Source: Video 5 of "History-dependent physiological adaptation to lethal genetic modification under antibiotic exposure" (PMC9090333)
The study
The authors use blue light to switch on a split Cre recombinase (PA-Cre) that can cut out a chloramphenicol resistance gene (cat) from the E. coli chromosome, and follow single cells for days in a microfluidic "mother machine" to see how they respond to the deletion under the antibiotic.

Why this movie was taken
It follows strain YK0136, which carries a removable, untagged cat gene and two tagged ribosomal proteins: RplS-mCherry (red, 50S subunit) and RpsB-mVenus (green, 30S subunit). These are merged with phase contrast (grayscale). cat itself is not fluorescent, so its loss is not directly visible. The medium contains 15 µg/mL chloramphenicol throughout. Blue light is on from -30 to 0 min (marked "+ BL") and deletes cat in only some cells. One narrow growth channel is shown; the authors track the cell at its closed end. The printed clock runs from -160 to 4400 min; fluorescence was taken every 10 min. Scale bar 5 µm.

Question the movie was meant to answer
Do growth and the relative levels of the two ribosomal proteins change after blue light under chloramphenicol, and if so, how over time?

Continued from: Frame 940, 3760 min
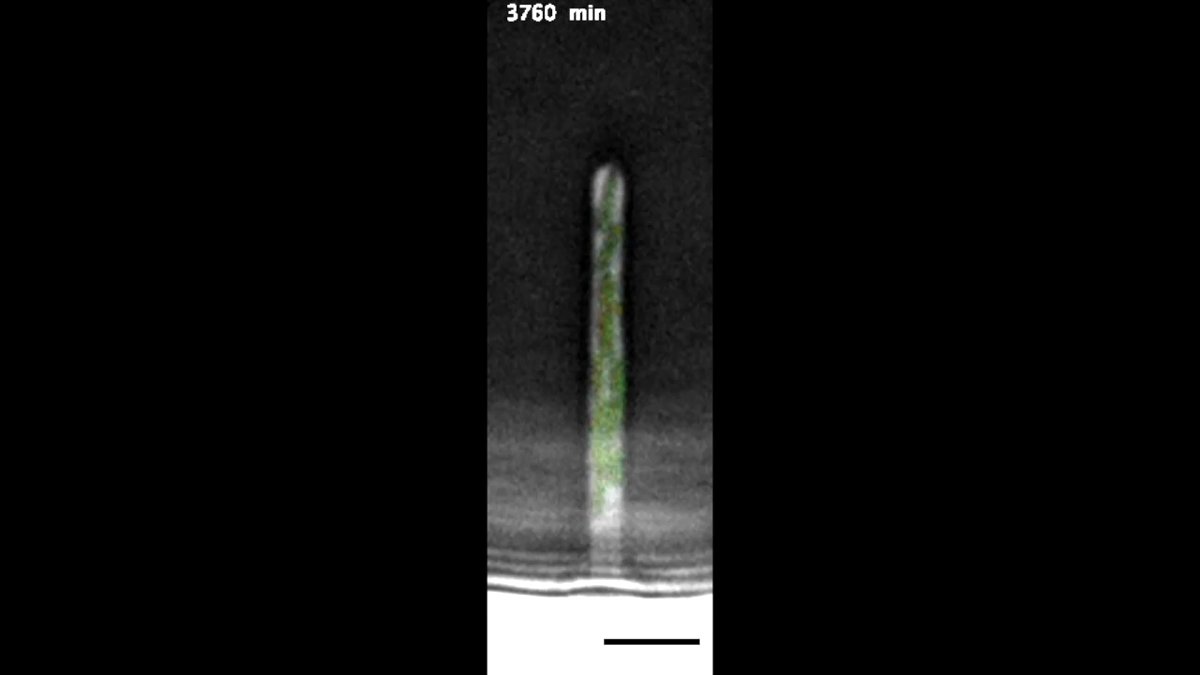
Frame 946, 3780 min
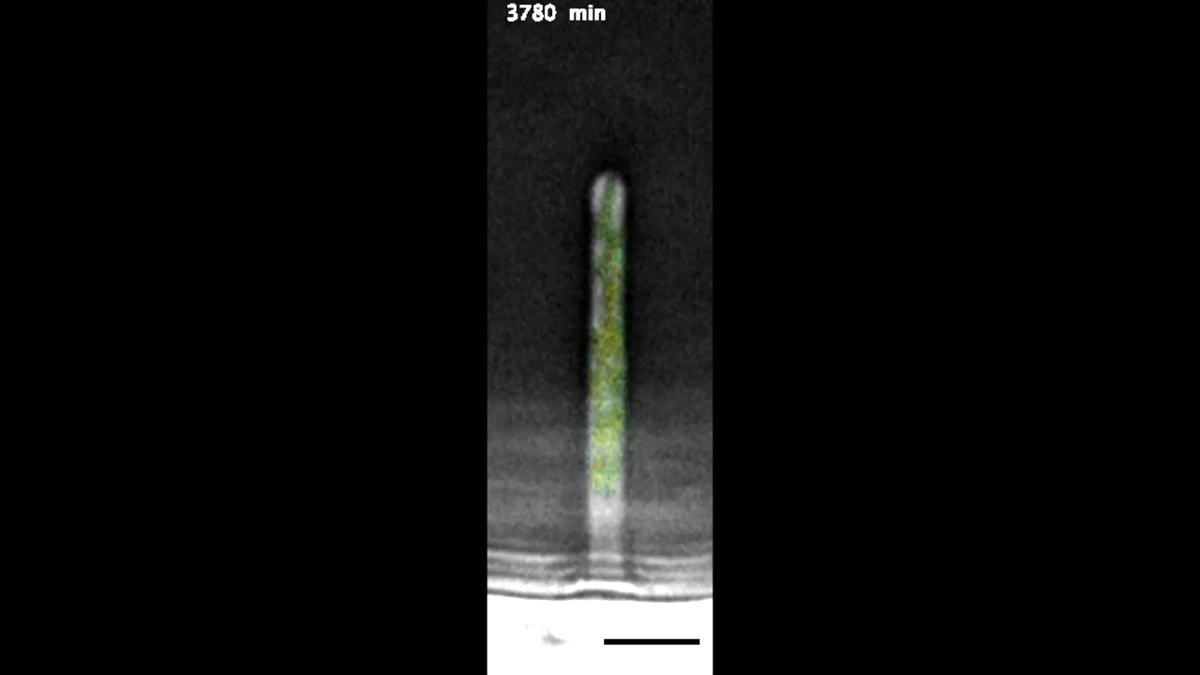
The cells repack more than they lengthen over these 20 min, so the interval says little about translation. The slender end that trailed along one wall toward the mouth is gone by 3770 min, leaving a blunt outer end and a file about 17 µm long, roughly 1 µm shorter. Either another outer cell was lost or this one drew back alongside its neighbours. The file's end then stays put.

Farther in, the tilted cells of the zigzag line up along one wall by 3780 min, closing the gaps there and leaving one opposite. Growth from within could be pressing them into this arrangement, but sliding would do the same.

Both ribosomal signals flare at 3770 min and are back near their 3760 min level by 3780 min, in every cell at once and while the channel outline shifts. Ribosomal proteins cannot be made and removed that fast, so this is refocusing. The ratio stays well below its pre-light value, with the most RplS-mCherry mid-file and the least at the closed end, so the lean toward RpsB-mVenus persists.

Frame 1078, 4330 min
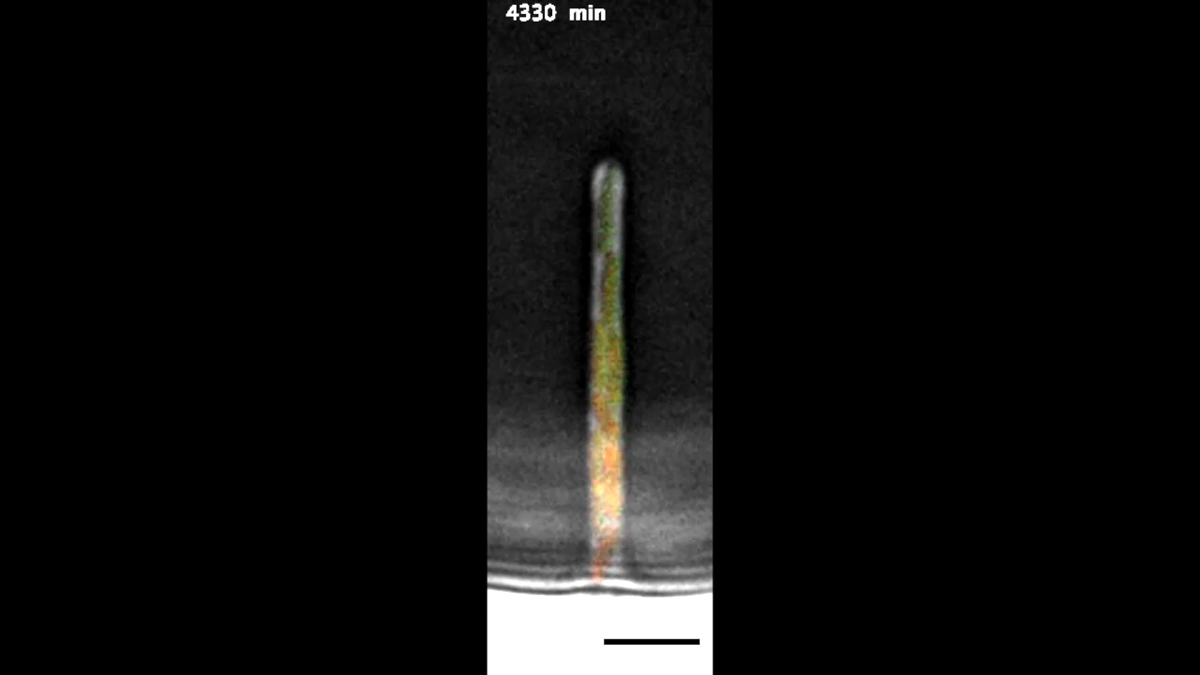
The cells keep growing under chloramphenicol, but growth falters again and both ribosomal proteins build up, RplS more than RpsB. The file refills the empty outlet by about 3850-3960 min, and its inner junctions move at a pace that implies doubling in 6-7 h. Between about 3950 and 4200 min they slow to roughly 11-16 h, although side-by-side packing could hide some growth, and then quicken to 7-8 h by 4330 min. Two outer cells lie side by side through the mouth by 4250 min, and only one slender RplS-mCherry-rich cell remains there at 4330 min, so at least one was lost.

From about 3950 min the ratio rises in every part of the file. In the outer cells it reaches about 1.4 times the pre-light value, mid-file it returns to that value, and the thin closed-end cells rise too but stay on the RpsB-mVenus side. This slowing with RplS-led accumulation repeats the earlier response on a smaller scale. It suggests that translation came under renewed strain, most in the outer relatives, which may differ in how well they hold subunit balance.

The closed-end cell lengthens from about 5 to 5.9 µm and divides by about 4100 min; its inner daughter is near 4.7 µm by 4330 min.

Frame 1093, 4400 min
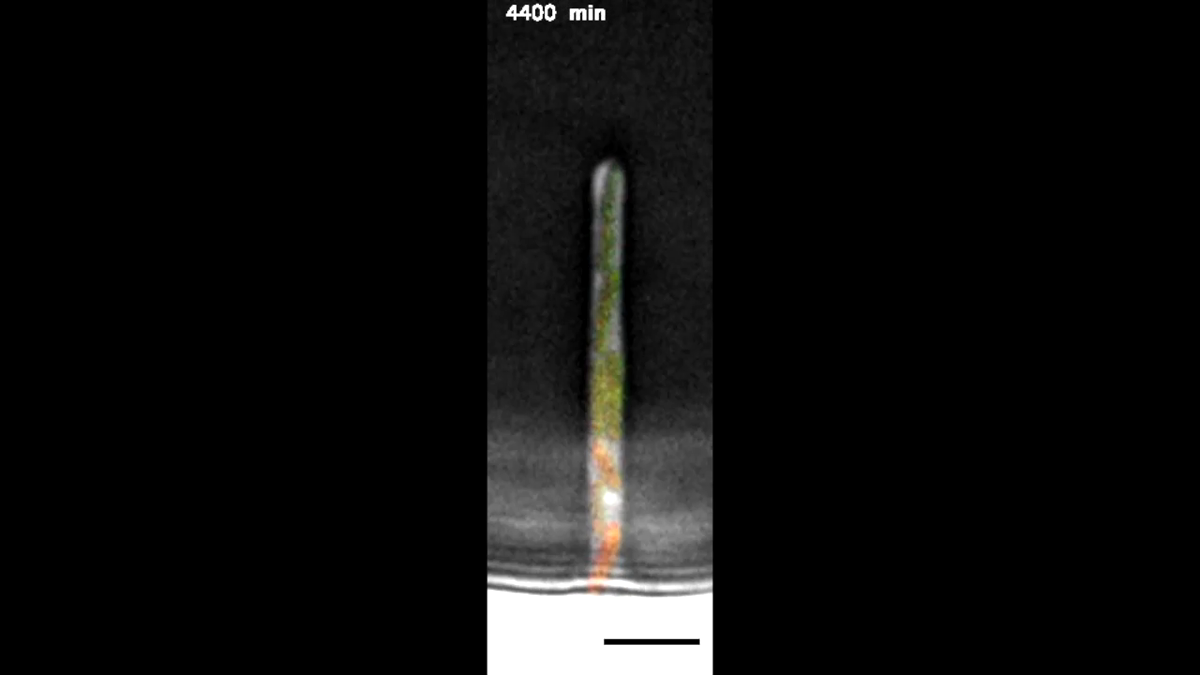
The cells that stay in the channel are still growing under chloramphenicol, and their growth is pushing the RplS-mCherry-rich relatives out. The inner edge of the mid-file group moves from about 8.5 to 10 µm from the closed end. If this is all elongation of the cells behind it, they double in about 5 h, although straightening of slender, staggered cells probably adds to it.

The slender cell at the mouth is gone by 4380 min. At 4400 min an RplS-mCherry-rich cell reaches the mouth and a gap opens behind it. That step of 2-3 µm in 10 min is sliding, not growth.

The innermost cells lean toward RpsB-mVenus, the mid-file cells are near their pre-light ratio, and the outer cells remain RplS-mCherry-rich, though slightly less so than at 4330 min. The outer signal weakens as side-by-side cells spread apart, so its brightness reflects packing, but the skew does not. The whole course fits delayed imbalance and slowing followed by partial recovery: the balance has returned, while growth is still some three times slower than before the light. If *cat* was lost, the retained lineage adapted without it, but the movie cannot confirm its excision.

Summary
Resistant *E. coli* acetylate chloramphenicol with the *cat* enzyme, which keeps their 50S subunits working. Before the blue light the cells double in about 75-100 min, with RplS-mCherry and RpsB-mVenus near balance. The light dims RpsB-mVenus in every cell for under an hour, probably by bleaching. If PA-Cre excised *cat*, growth would then dilute the inherited enzyme. From about 260 min both proteins build up, RplS more than RpsB, while doubling slows to about 2-2.5 h by 280-430 min and 3 h by 440 min. RplS levels off, RpsB declines, and the RplS:RpsB ratio reaches five times its pre-light value around 1950-2050 min. Growth by then is near its slowest, doubling in about a day, but never visibly stops. From about 2200 min RplS is diluted while RpsB is replaced; the ratio is back at its pre-light value by 3110 min and falls below it by 3740 min. Doubling recovers only to about 11 h, then 5-8 h. From 3950 to 4200 min growth falters again as RplS rises in all cells, most in the outer ones. This fits slow, incomplete physiological adaptation of translation.

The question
Yes for this lineage: both growth and ribosomal protein balance change, together and reversibly. The ratio departs from baseline at 300-350 min, peaks near 1950-2050 min and returns by 3110 min; growth slows and partly recovers over a similar course, remaining several times slower than before the light. The ratios are display-scaled fluorescence, and doubling times are approximate because cells slide and repack. In the paper's companion movie of YK0138, given chloramphenicol directly, the ratio rises about fourfold and stays high for days while growth is arrested. Blue light is therefore not needed for the tilt, and repeated imaging alone does not restore balance. The movie cannot show that *cat* was deleted, and has no undeleted cell beside it. The same group reports that a small fraction of deleted cells go on growing without other genetic changes (PMC10262074). A recent preprint warns that fluorescent proteins can misreport ribosome abundance under chloramphenicol (PMC13622061).

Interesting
1. The imbalance has two phases. RplS first climbs about threefold from its post-light low while RpsB rises less (260-440 min); later RplS slowly falls and RpsB falls faster (480-1950 min). Recovery is the reverse: RplS is lost while RpsB holds. Delayed mCherry maturation, about an hour (PMC3796512), could raise the ratio by at most about twofold. Confidence is moderate, because the signals also depend on packing. Test: swap the fluorophores and measure both proteins by mass spectrometry.

2. Growth and balance move together, even in a late relapse (3950-4200 min), which leaves relatives different: RplS-rich outside, RpsB-leaning inside. They may inherit or make RplS unequally, or differ genetically. The difference is fairly certain, its cause is not. Test: trace lineages, then collect and sequence cells, including the *cat* locus.

3. Balance is restored well before fast growth. At 3110-3220 min the ratio equals its pre-light value, yet doubling takes about 11 h, and at 3740-3900 min the ratio overshoots toward RpsB. Matched subunits may be necessary for growth under the drug but not sufficient. Confidence is moderate. Test: measure ratio and growth in many recovering and arrested cells.

